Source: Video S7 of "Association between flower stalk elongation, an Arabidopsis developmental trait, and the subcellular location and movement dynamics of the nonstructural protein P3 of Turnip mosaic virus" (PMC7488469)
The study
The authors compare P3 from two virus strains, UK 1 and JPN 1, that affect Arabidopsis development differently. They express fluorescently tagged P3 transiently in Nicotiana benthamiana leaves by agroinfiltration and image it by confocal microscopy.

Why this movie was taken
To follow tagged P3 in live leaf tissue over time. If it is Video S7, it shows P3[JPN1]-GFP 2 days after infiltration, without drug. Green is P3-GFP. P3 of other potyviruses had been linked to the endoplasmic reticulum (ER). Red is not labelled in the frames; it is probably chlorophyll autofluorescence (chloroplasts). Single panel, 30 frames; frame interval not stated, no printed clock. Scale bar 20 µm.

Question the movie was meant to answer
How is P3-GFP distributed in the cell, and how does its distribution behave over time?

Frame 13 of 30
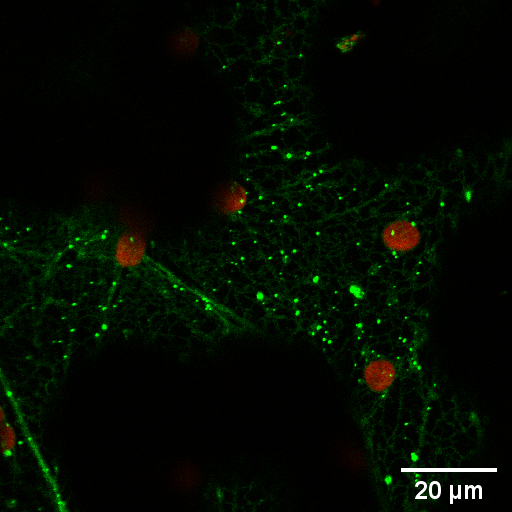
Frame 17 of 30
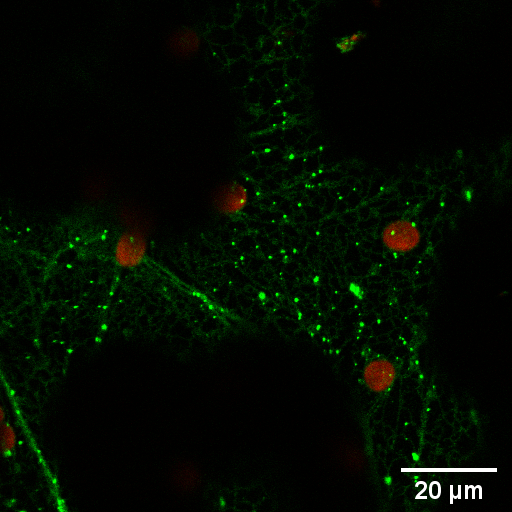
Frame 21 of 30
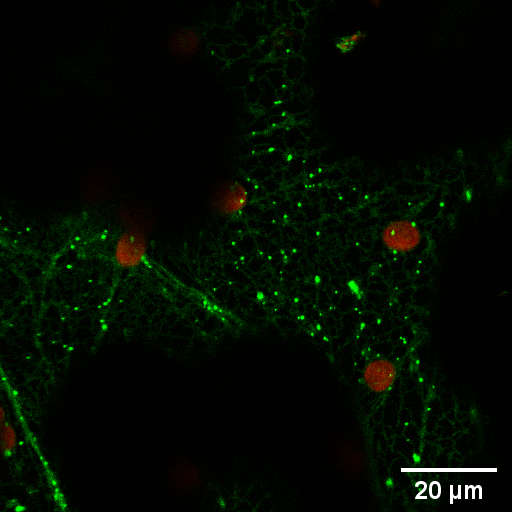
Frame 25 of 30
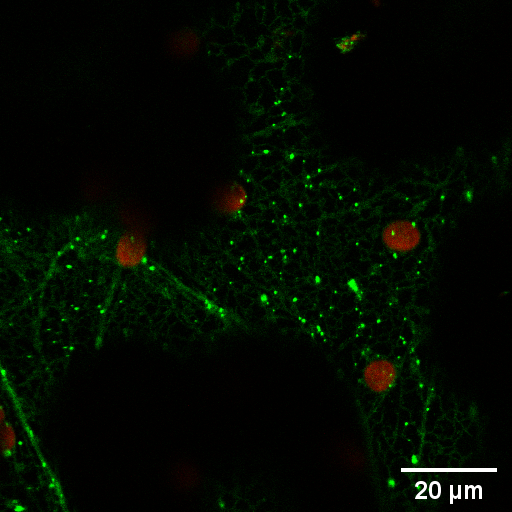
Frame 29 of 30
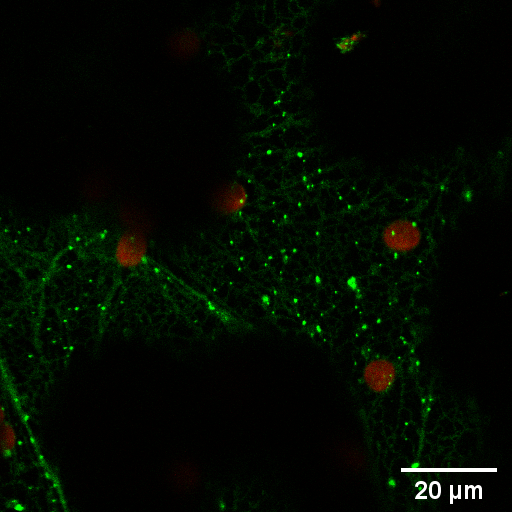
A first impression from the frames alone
An ER-like strand gains definition in open mesh, and a punctum at rest for about 13 frames then travels along it. Seen: a punctum above the right-hand chloroplast stays almost fixed in frames 1-13. It then moves steadily toward mid-lobe, by roughly 8-9 µm by frame 30. Around frames 11-26 a faint oblique P3-GFP strand becomes easier to see along much the same line. The notes follow puncta on strands that were already visible, not a strand emerging from mesh. Known: cortical ER tubules are remodelled along actin. Inference: a new actin cable may have bundled the ER and recruited a stationary P3 body, so that track formation, rather than motor activation on the punctum, set the start time. Alternatively, the punctum pulled the ER into line as it moved.

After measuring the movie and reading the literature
ER strand straightens, then resting viral-protein spot follows
In one event in one plant cell, pieces of the membrane network lined up into a straighter strand a few seconds before a resting spot of viral P3 protein travelled about 9 µm along it; of 15 other departures checked, only one showed a comparable gain, and that spot was joining a strand already there.

What this movie cannot test comes first: it has no actin marker and shows one event, so cause and mechanism are untested. The one test of generality that could be run came out against the idea: of 15 other departures, in this movie and two others, 14 had no strand gain and the fifteenth was a body joining a cable already there.

The event itself is real. In leaf cells making the viral protein P3, small bright P3 bodies sit on the endoplasmic reticulum (ER). One rests within 0.2 µm for nine frames, is displaced sideways at frames 10-11, pauses, and from frames 14-15 runs 9.4 µm toward mid-lobe by frame 30. At the 0.78 s per frame printed on Fig. S3B, that is about 0.8 µm/s. Contrast and alignment along its line rise at frames 9-12, depending on the measure, and are clear before travel even with puncta masked. Few random mesh segments gain as much: 99.87th percentile in a fixed window, about the 99th when any window is allowed. Drift, bleaching and general focus do not explain it.

Two corrections to the first reader. The strand was not born from nothing: the stretch beside the body was there from frame 1, and what filled was a gap further along and a stronger left end. And alignment precedes travel by 2-6 frames, but not clearly the first sideways step.

The order speaks against the body having dragged the ER into line as it travelled. Four off-line neighbours stayed put, which fits local capture. Against a tight link, the body runs along the strand's edge, the strand fades while it still moves, and seven of eight other departures in this movie also start at frames 9-12. That clustering may be search bias, or a wider streaming change acting on both ER and bodies. I give capture in this event about 50% and a common cause about 30%.

Actin is inference from other samples: P3 bodies lie along talin-labelled actin and latrunculin B stops their advance. My latrunculin comparison is weak, since S9 is shorter and blurrier.

The source paper reports mobility, oscillation and actin dependence and tracks two other puncta, not this sequence. Actin-driven ER remodelling and organelle pausing and resuming are established (the nearest paper opened), and in Golgi trapping the body pulls the ER, the opposite order. What is left as new is one ordering in one event. It is a new case of a known kind, of modest interest.

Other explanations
1. Common cause: a wider actin or streaming change both remodels the ER and sets the punctum moving, with the ER strand as a bystander. For: 7 of 8 other departures found in this movie begin at frames 9-12, without strand gain in most (search bias not excluded); simultaneous sideways step. About 30%.
2. The punctum pulled the ER into line as it moved. Against: the gain is present by frames 9-13, before travel. Not excluded for the small sideways step at frames 10-11, nor for keeping the strand straight later (contrast peaks in frames 18-24). About 5-10%.
3. Bulk drift of the ER carrying the punctum. Texture along the strand correlates best at zero shift in all phases while the punctum moves up to 6-7 px/frame; static texture could bias this to zero. About 5%.
4. Strand already there but slightly out of plane. The right-hand stretch was there from frame 1; neighbouring sharpness did not change, but a very local tilt cannot be excluded in one plane. About 5%.

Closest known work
Nearest: PMC5216105 (opened, passages; review): actin/myosin-driven ER remodelling, tubule growth at 1-1.5 µm/s, organelles pausing at cortical microtubule-ER sites and resuming, tethered organelles moving together. Left as new: only the ordering in one event of a viral P3 body, strand alignment first and travel after.
PMC7488469 (opened; source): same movie, mobile and oscillating puncta, actin dependence; no strand-departure link.
PMC4033215 (opened, passages): ER tubule persistency, lateral sliding, myosin XI; no individual P3 bodies.
PMC5853478 (opened, passages): a trapped Golgi body pulls ER along its track (41 of 45 controls); the opposite order.
PMC13680970 (opened, passages): direct motor against hitchhiking models in N. benthamiana; no P3.
Search abstracts only: PMC5824935 (VirE2 moving along ER), PMC3789768 (TuMV and host transport), PMC7322076 (Golgi capture of ER exit sites).

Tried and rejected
Drift, repeated frames, bleaching, general focus change: do not explain it.
Pulling by the punctum as the cause of alignment: order of travel is wrong.
Generality: automatic rest-to-go search, puncta masked, eight rotated control paths per event. Mean gain -0.3 in 8 main-movie events and 0.3 in 6 S5 events, like controls; one S11 event 1.2. Paths used were on average brighter than controls (8.5 against 4.3; 7.3 against 4.0), so puncta tend to leave along strands already there, though single events did not all show this. The filter dropped the target itself because of its early sideways step and pause, so the event list is incomplete; the same ridge measure applied by hand to its path does find its gain.
Second event at (175,286), gain 6.0: by eye a punctum joining an existing cable.
Flow along the strand: zero shift, not decisive.
Latrunculin comparison: weakened by fewer frames and blur in S9.
S8 and S16 opened, not measured.

